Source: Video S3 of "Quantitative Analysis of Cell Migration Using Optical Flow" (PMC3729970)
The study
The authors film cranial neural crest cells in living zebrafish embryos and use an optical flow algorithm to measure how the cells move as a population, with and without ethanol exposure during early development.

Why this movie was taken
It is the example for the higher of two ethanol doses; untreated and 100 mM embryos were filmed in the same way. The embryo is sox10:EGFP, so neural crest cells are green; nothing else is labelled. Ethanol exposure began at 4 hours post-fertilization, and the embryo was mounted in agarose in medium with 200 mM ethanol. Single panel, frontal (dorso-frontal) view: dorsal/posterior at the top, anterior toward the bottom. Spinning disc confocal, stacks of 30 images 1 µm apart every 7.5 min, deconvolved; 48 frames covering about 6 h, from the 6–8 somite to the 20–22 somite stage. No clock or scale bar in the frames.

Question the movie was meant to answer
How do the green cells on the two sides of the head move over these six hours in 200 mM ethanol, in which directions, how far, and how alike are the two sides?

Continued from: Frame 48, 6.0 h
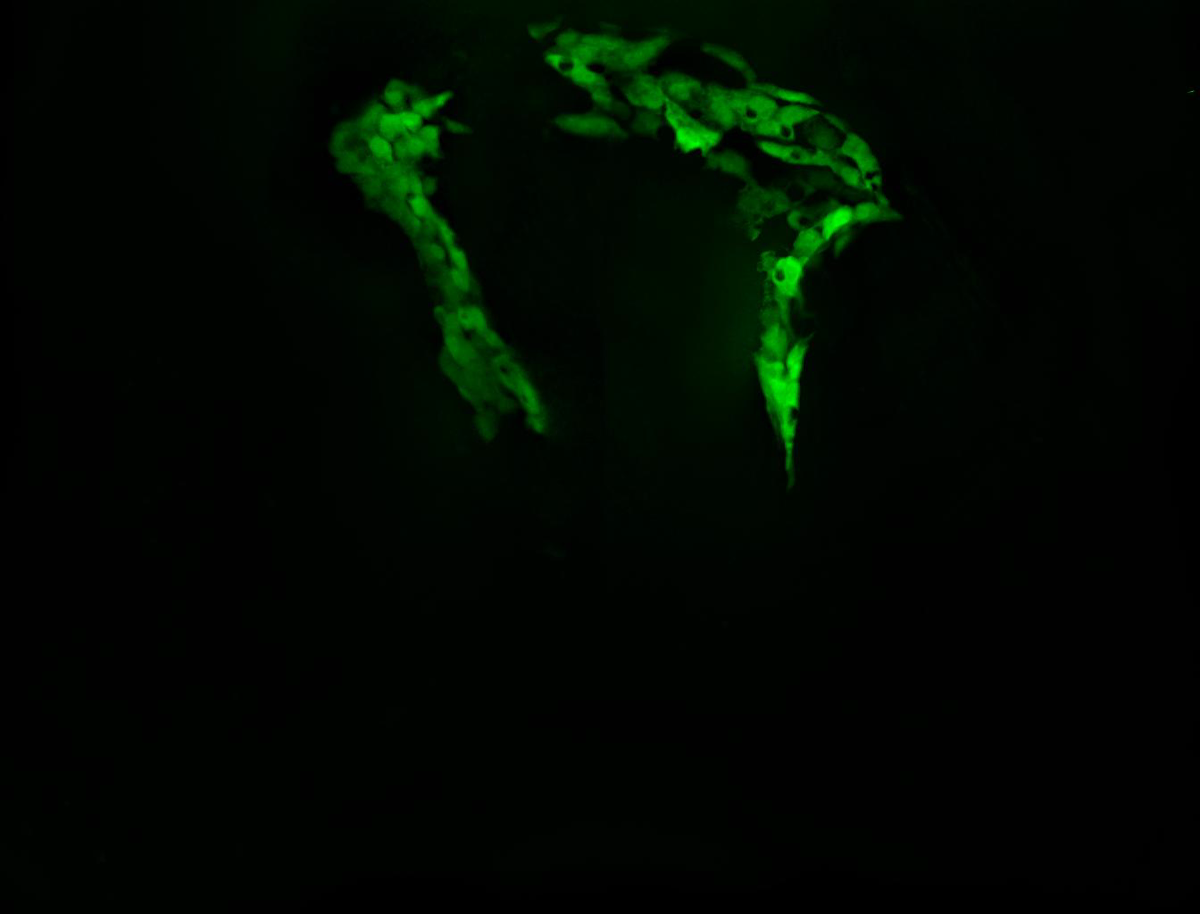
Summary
Cranial neural crest cells leave the dorsal neural tube and, in zebrafish generally, crawl in contact with one another around the brain and eyes. Here, sox10:EGFP cells begin as an arch over the dorsal midline. Until about 0.5 h most of the advance is shared by all groups and probably carried by tissue movement or drift. Local migration then becomes clearer: by 1.3 h each side forks around what is probably the optic vesicle. Between about 1 and 2 h the bridge and the posterior left group slide two to three cell widths toward the embryo's right while the right group stays put. Anterior gain is essentially complete by about 2.8 h. Between 2.8 and 3.4 h the midline bridge breaks, and most of its cells later stay with the left group. The lateral routes lose their leading cells from view, the left by about 3.8 h and the right by 5.0 h, through deeper migration, dimming or death. From 3.4 h cells mostly reshape: medial limbs cluster by 5.0 h, and leaders extend and withdraw processes with little net gain. A forward jump just before 5.6 h is shared by the whole crest and is probably a shift of the embryo or field.

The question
The movie answers this partly. Cells move anteriorly on both sides, along medial and lateral flanks of the presumed optic vesicles (1.3 and 2.2 h). Net medial advance is roughly seven cell widths on the right and nine on the left, and up to a third of it is early drift. The left limb finishes nearly two cell widths ahead, about half of that being a thin process (6.0 h). The sides otherwise differ: the right medial limb slants toward the midline and is broader and two-pronged, while the left runs nearly straight forward from 0.9 h and tapers; the right lateral chain stays visible longer; the left keeps the bridge cells and a short lateral stub. In the study's untreated and 100 mM examples, the medial streams go about twice as far or more by 2.8 h, reach the edge of the view on both sides, and lose the midline bridge within about an hour. That fits slower, shorter and less even migration at 200 mM, but there is one embryo per condition, and tilt, depth and the missing scale limit measurement.

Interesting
First, many cells surround sharp round dark spaces, which look scarcer in the untreated example. One left cell rounds, opens into a cup around such a space, and still encloses one at the end without dividing or fragmenting (4.6–6.0 h). This could be engulfment or a vacuole. The spaces are real with fair confidence; their contents are unknown, and the excess over the control is less certain. A membrane label, a lysosomal dye and annexin V could distinguish these, in controls too.

Second, ragged cells and small EGFP beads appear repeatedly along the left medial edge (0.5, 1.8, 4.2–6.0 h). Ethanol increases apoptosis in cultured neural crest cells and in zebrafish embryos [PMC7561719], so local death is plausible here, as is membrane shedding, with moderate to low confidence. Live caspase reporters and deeper stacks, across many embryos, would test whether this side or ethanol matters.

Third, bridge cells first shift right, then mostly end with the left group. Because the posterior left group makes the same early shift, converging tissue or head roll is a likelier cause than cells choosing a side. The final imbalance is clear; its cause is uncertain. Photoconverting single bridge cells alongside a nuclear label for all tissue would separate choice from roll.

